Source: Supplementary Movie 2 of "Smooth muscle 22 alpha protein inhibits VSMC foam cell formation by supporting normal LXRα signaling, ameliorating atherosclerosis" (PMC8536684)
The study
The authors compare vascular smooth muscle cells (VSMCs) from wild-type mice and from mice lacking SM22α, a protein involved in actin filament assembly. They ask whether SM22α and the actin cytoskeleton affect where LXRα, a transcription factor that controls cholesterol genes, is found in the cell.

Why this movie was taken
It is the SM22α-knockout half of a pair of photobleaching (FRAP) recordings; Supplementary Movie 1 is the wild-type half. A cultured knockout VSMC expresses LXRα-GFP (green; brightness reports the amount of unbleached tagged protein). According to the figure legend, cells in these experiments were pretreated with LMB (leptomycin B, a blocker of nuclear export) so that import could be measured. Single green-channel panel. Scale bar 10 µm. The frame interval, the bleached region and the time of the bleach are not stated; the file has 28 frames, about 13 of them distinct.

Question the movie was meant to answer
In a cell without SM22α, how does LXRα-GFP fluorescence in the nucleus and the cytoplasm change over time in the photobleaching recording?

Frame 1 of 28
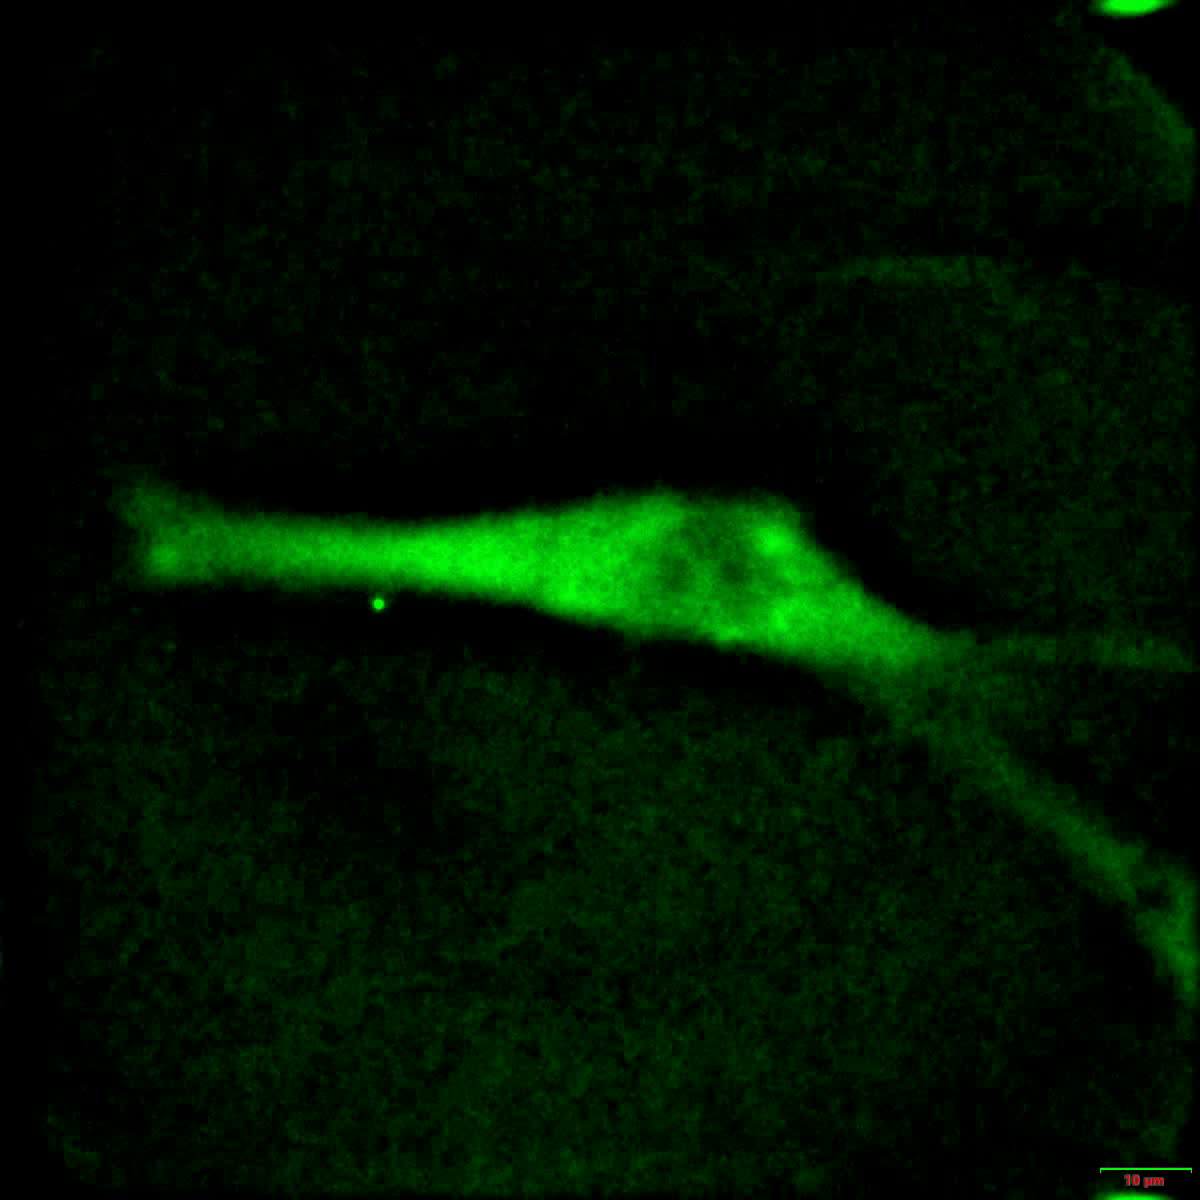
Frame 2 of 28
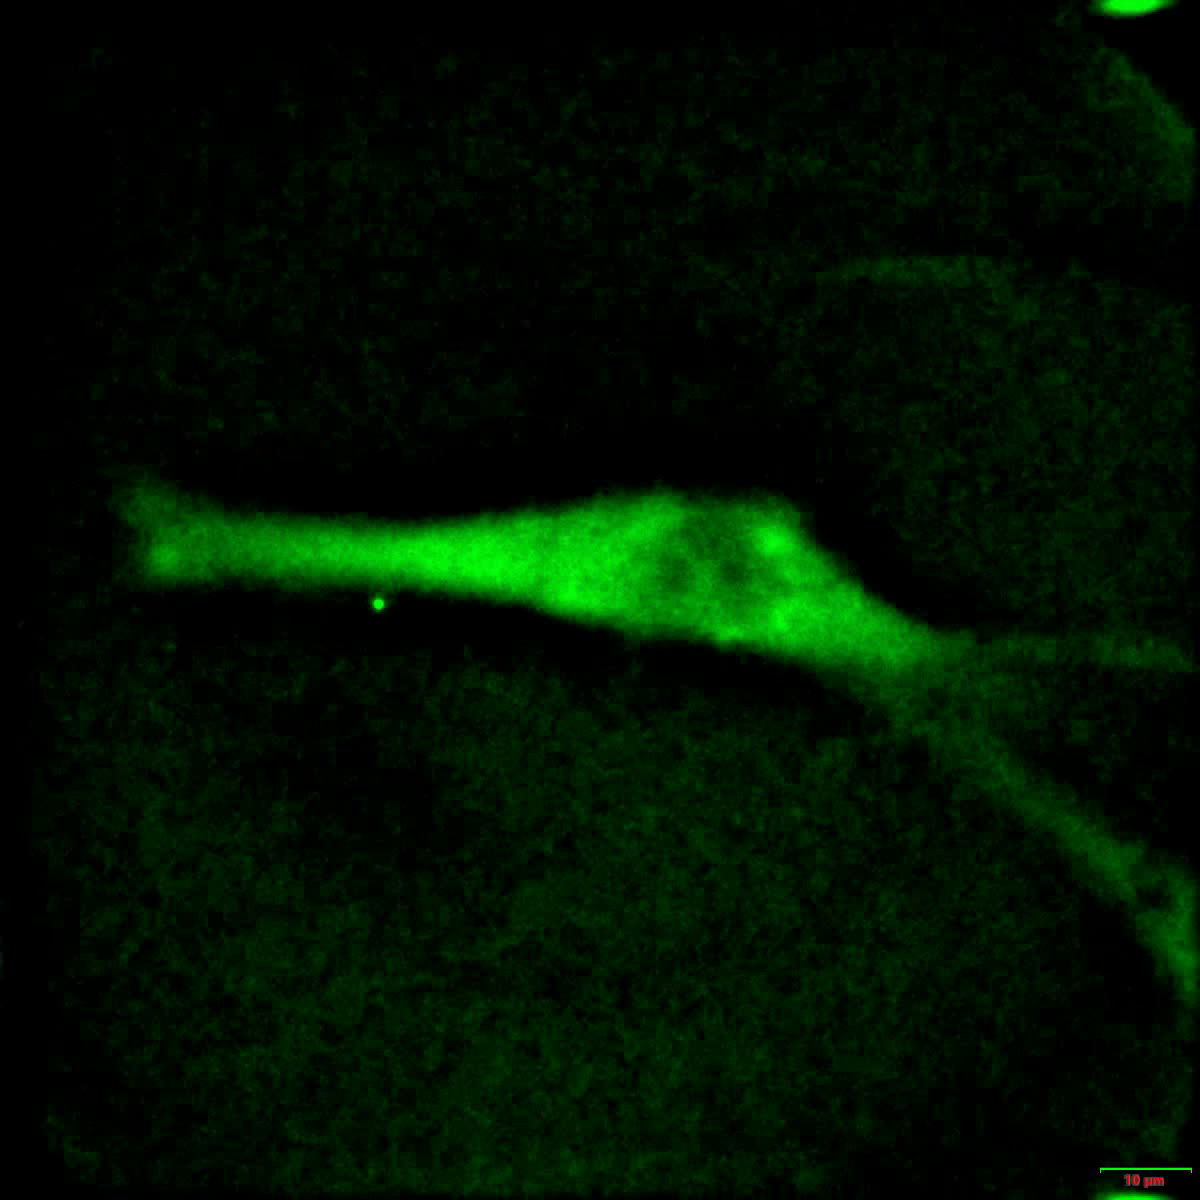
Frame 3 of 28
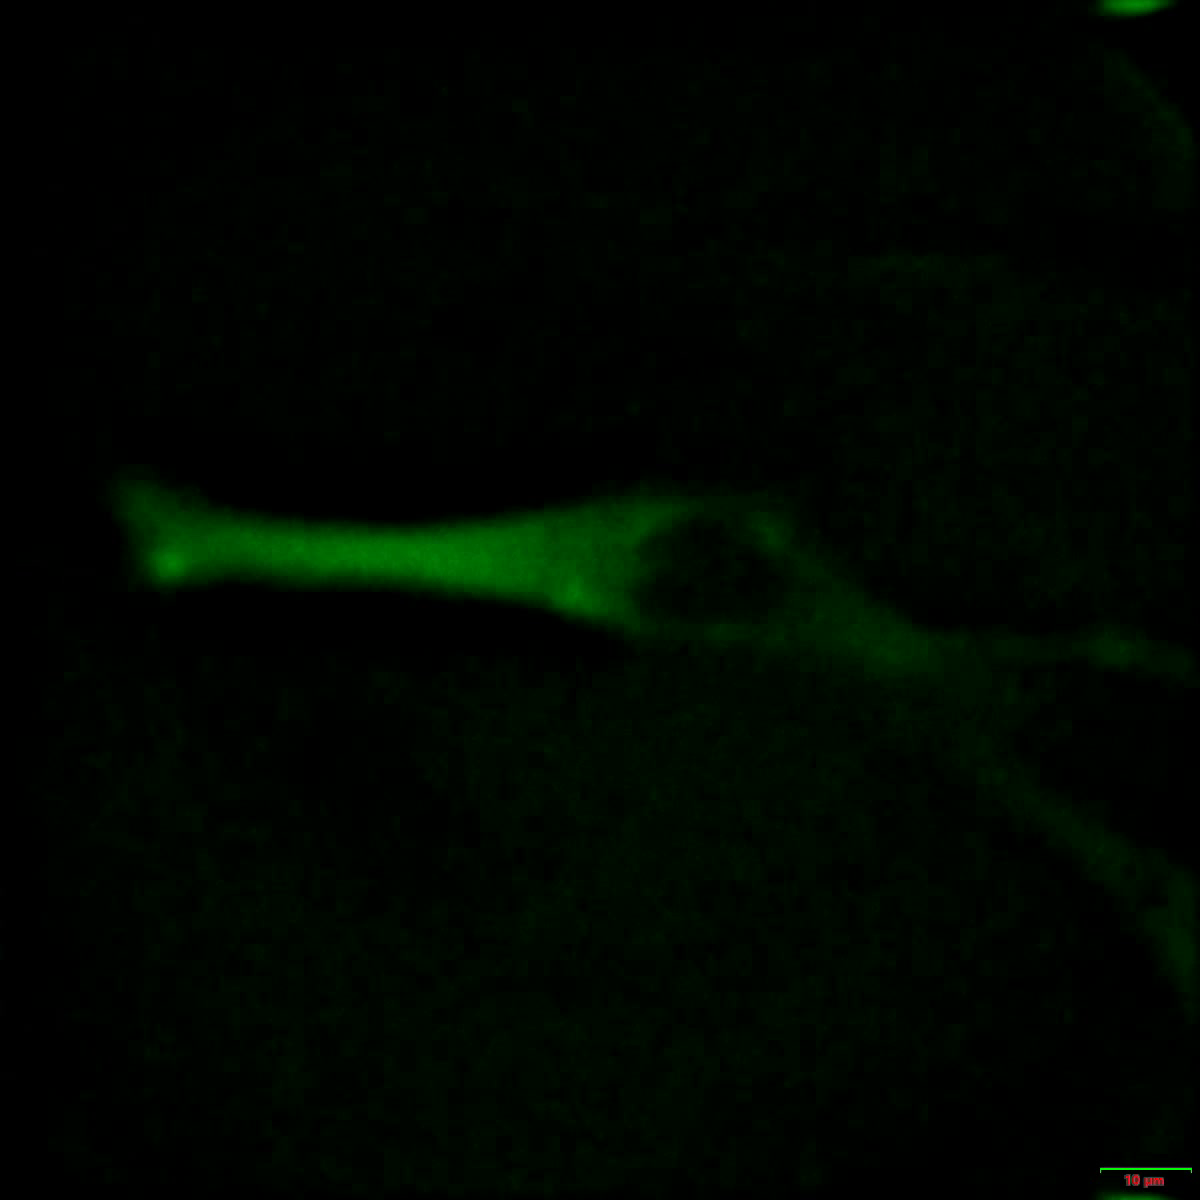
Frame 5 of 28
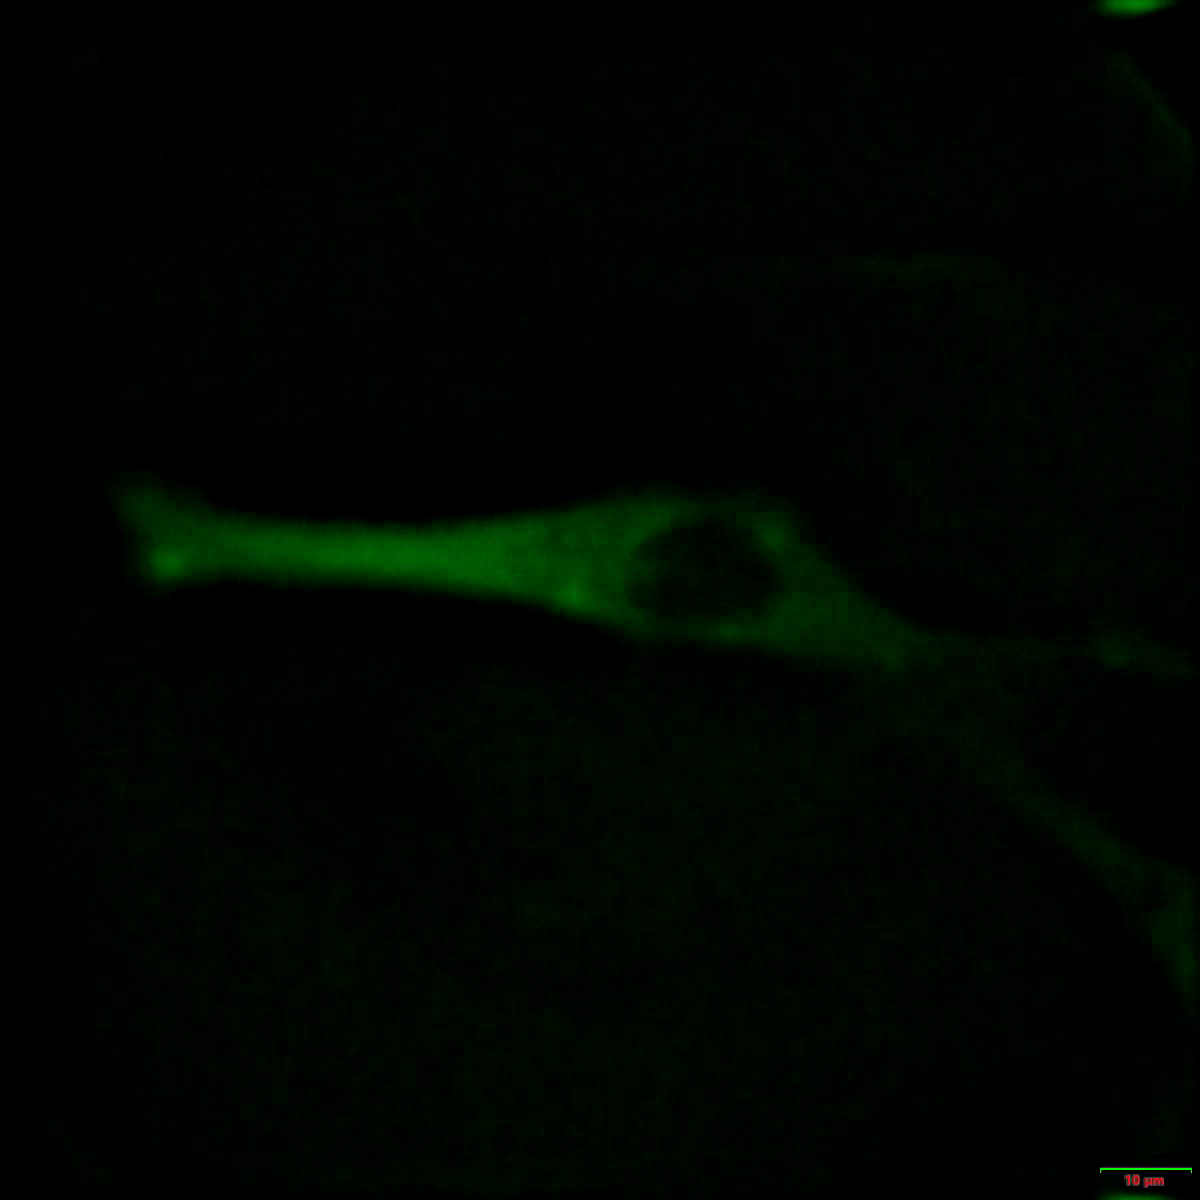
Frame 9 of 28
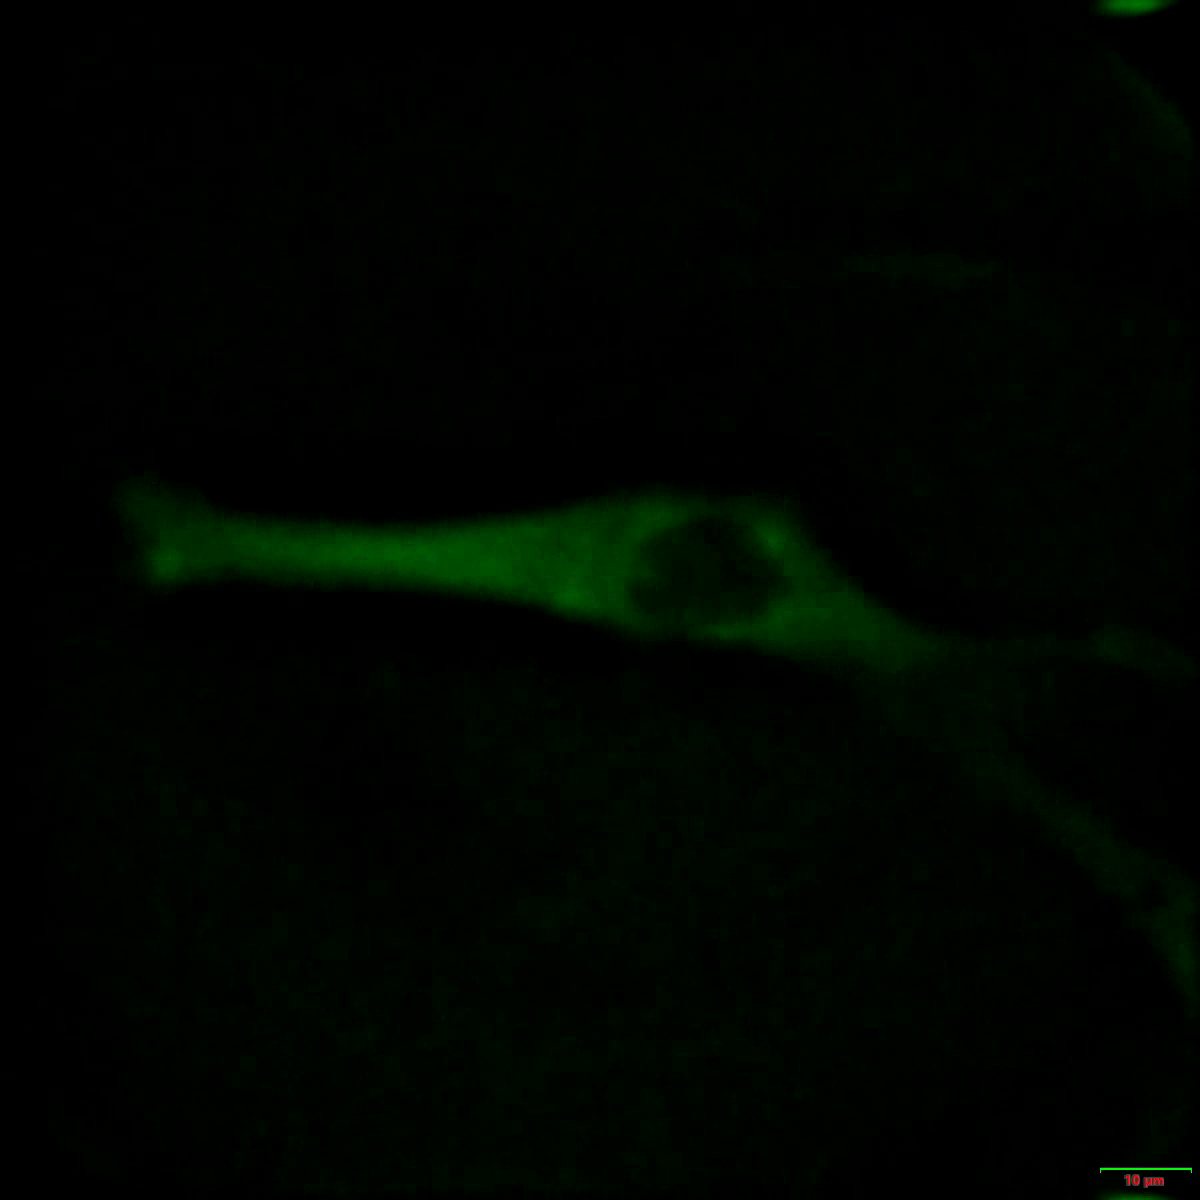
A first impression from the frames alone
LXRα-GFP stays lower in the nucleus than in the cytoplasm although CRM1 export is said to be blocked. Seen: before bleaching, the nucleus has only about 57% of the arm's brightness, and at the last exposure about 61%. It never exceeds the cytoplasm. Established: LMB blocks CRM1 export, so a CRM1-exported protein that is imported freely should build up in the nucleus. Inference: in this cell import is weak, the receptor is held in the cytoplasm, it leaves by another route, or LMB was brief or incomplete. The wild-type recording described in the earlier summary started with a nucleus brighter than the cytoplasm, so steady distribution may differ more clearly between the two cells than recovery speed does. That is one cell each, and overexpression could also saturate import.

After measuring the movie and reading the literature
Knockout cell keeps LXRα mostly outside its nucleus
In the one SM22α-knockout muscle cell filmed, the cholesterol-sensing receptor LXRα is dimmer in the nucleus than in the cytoplasm, as the paper already shows in other ways; because it still enters within minutes, some probably also leaves although export was said to be blocked, but no control in the movies or figures tests this.

Not tested, and not testable on these files: whether leptomycin B worked, and whether losing SM22α is the cause. There is one knockout cell and one wild-type cell.

LXRα is normally nuclear. In the knockout cell (1 of 1) the nucleus has 0.62-0.66 of the arm's brightness before bleaching and 0.65-0.68 at the end. The size depends on how it is measured: nucleoplasm without dark nucleoli is 0.76-0.78 of the arm, and other references and display gammas span 0.48-0.84. The direction does not: every pre-bleach knockout value is below 1 and every wild-type value above 1. About one nuclear patch in five still beats a random cytoplasmic patch, so this concerns means. The late frames no longer separate the cells (0.68 and 0.72), since the wild-type nucleus had not finished refilling.

The low nuclear share is the paper's own message: Fig 2d, Fig 2e with LXRα-GFP, Supplementary Fig 2b (about 34% against 93% nuclear, by eye) and Supplementary Fig 5b. Fig 4a shows these very cells but normalises the start to 1, so the different shares vanish from its plot.

What remains is the drug puzzle. The Methods give 5 nM and treatment before imaging; I found no duration, untreated comparison or CRM1 cargo. The knockout nucleus regains its starting ratio by the last frame under every reference and gamma tried (104-115% of bleached depth). If nothing left, such entry should soon lift the nucleus above the cytoplasm. Exit therefore probably continues, through weak or brief drug treatment or another route. Complete retention without exit fits poorly.

Several measurements limit this. On the 28-frame clock the knockout ratio rises at 0.26-0.79 of the wild-type rate, but if repeated frames are dropped it rises faster. The 125 s plot axis favours the first clock without proving it. Scaled to each cell's starting ratio, turnover ranges from 0.32 to 1.94 of wild type, so I withdraw an earlier claim of equal exit. Fractional recovery of the ratio at 95 s is no worse in the knockout (0.69-0.82 against 0.44-0.75).

A caution: the knockout field away from the cell drops to a third at the bleach; the wild-type field barely changes. Uncorrected, the knockout seems to recover 0.18 by 95 s; corrected, 0.80. The published knockout curve resembles the uncorrected value. One cell cannot judge a 25-cell mean.

Verdict: a true observation, already in PMC8536684. New is only an untested inference worth one control: a CRM1 cargo beside LXRα-GFP, with and without the drug.

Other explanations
1. LMB inactive, too brief or omitted for this cell, CRM1 export running. For: 5 nM, no duration or cargo control found. Against: nothing decisive. A route within the best explanation; about 45%.
2. LMB active, LXRα-GFP leaves by a CRM1-independent or passive route. For: continuing exchange. Against: no direct test; a GFP fusion is large for passive passage (established). Also within the best explanation; about 20%.
3. Ordinary cell-to-cell or expression spread, genotype unrelated. For: 1 cell per genotype; recovery not slower in KO after normalisation. Against: the paper's endogenous fractionation, blots and staining point the same way. About 20%.
4. Stable trapping of a fixed cytoplasmic fraction with no exit. For: gives nucleus below cytoplasm. Against: the nucleus refills to its starting ratio. About 10%.
5. Optical or display artefact as the whole cause. For: nucleoli, arm choice and gamma shift the size. Against: direction holds in every reference and gamma and reverses in WT. About 5%.

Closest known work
Nearest, opened: PMC8536684, the source paper. Same cells and protein; reports cytoplasmic LXRα and slower import in KO. Left as new: only the live nucleus/cytoplasm ratio under reported LMB in one KO cell, and the untested inference that exit continues.
PMC8581030 (opened): its correction; nothing further on this point.
PMC4694942 (opened): LXRβ held in the cytoplasm of colon cancer cells by truncated RXRα; says tagged LXRs are usually nuclear in an NLS-dependent way, citing Prüfer & Boudreaux 2007 and Miller 2009 (not opened). Same: cytoplasmic partner keeps an LXR out. Differs: isoform, cell, partner, no photobleaching.
PMC6349166 (abstract only): LXRβ moves to the nucleus with agonist in gastric cancer cells. PMC7596556 (abstract only): transportin-2 retains oestrogen receptor in the cytoplasm rather than exporting it. PMC3928398 and PMC6249979 (abstracts only): MRTF-A and G-actin, the established parallel.
No opened paper tested LMB on LXRα; five searches returned none, weak evidence since they match only titles and abstracts of open papers.

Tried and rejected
Display, focus or region artefact as the whole cause: rejected. Nucleoli as the whole cause: rejected, nucleoplasm still 0.76 of arm. Raw pre/post comparison in KO: rejected, field-wide drop to 0.34. Exponential plateaus: rejected, amplitude unconstrained or at bound. My earlier claim of equal turnover in both genotypes: withdrawn, ratio 0.32-1.94 by reference, gamma and window. A numerical 'entry is two thirds of WT': widened to 0.26-0.79, and reversed if duplicate frames are dropped from the clock. Fully trapped receptor with no exit: disfavoured. Matching KO figure panels to movie frames by eye: consistent with 5 s per frame, not decisive.

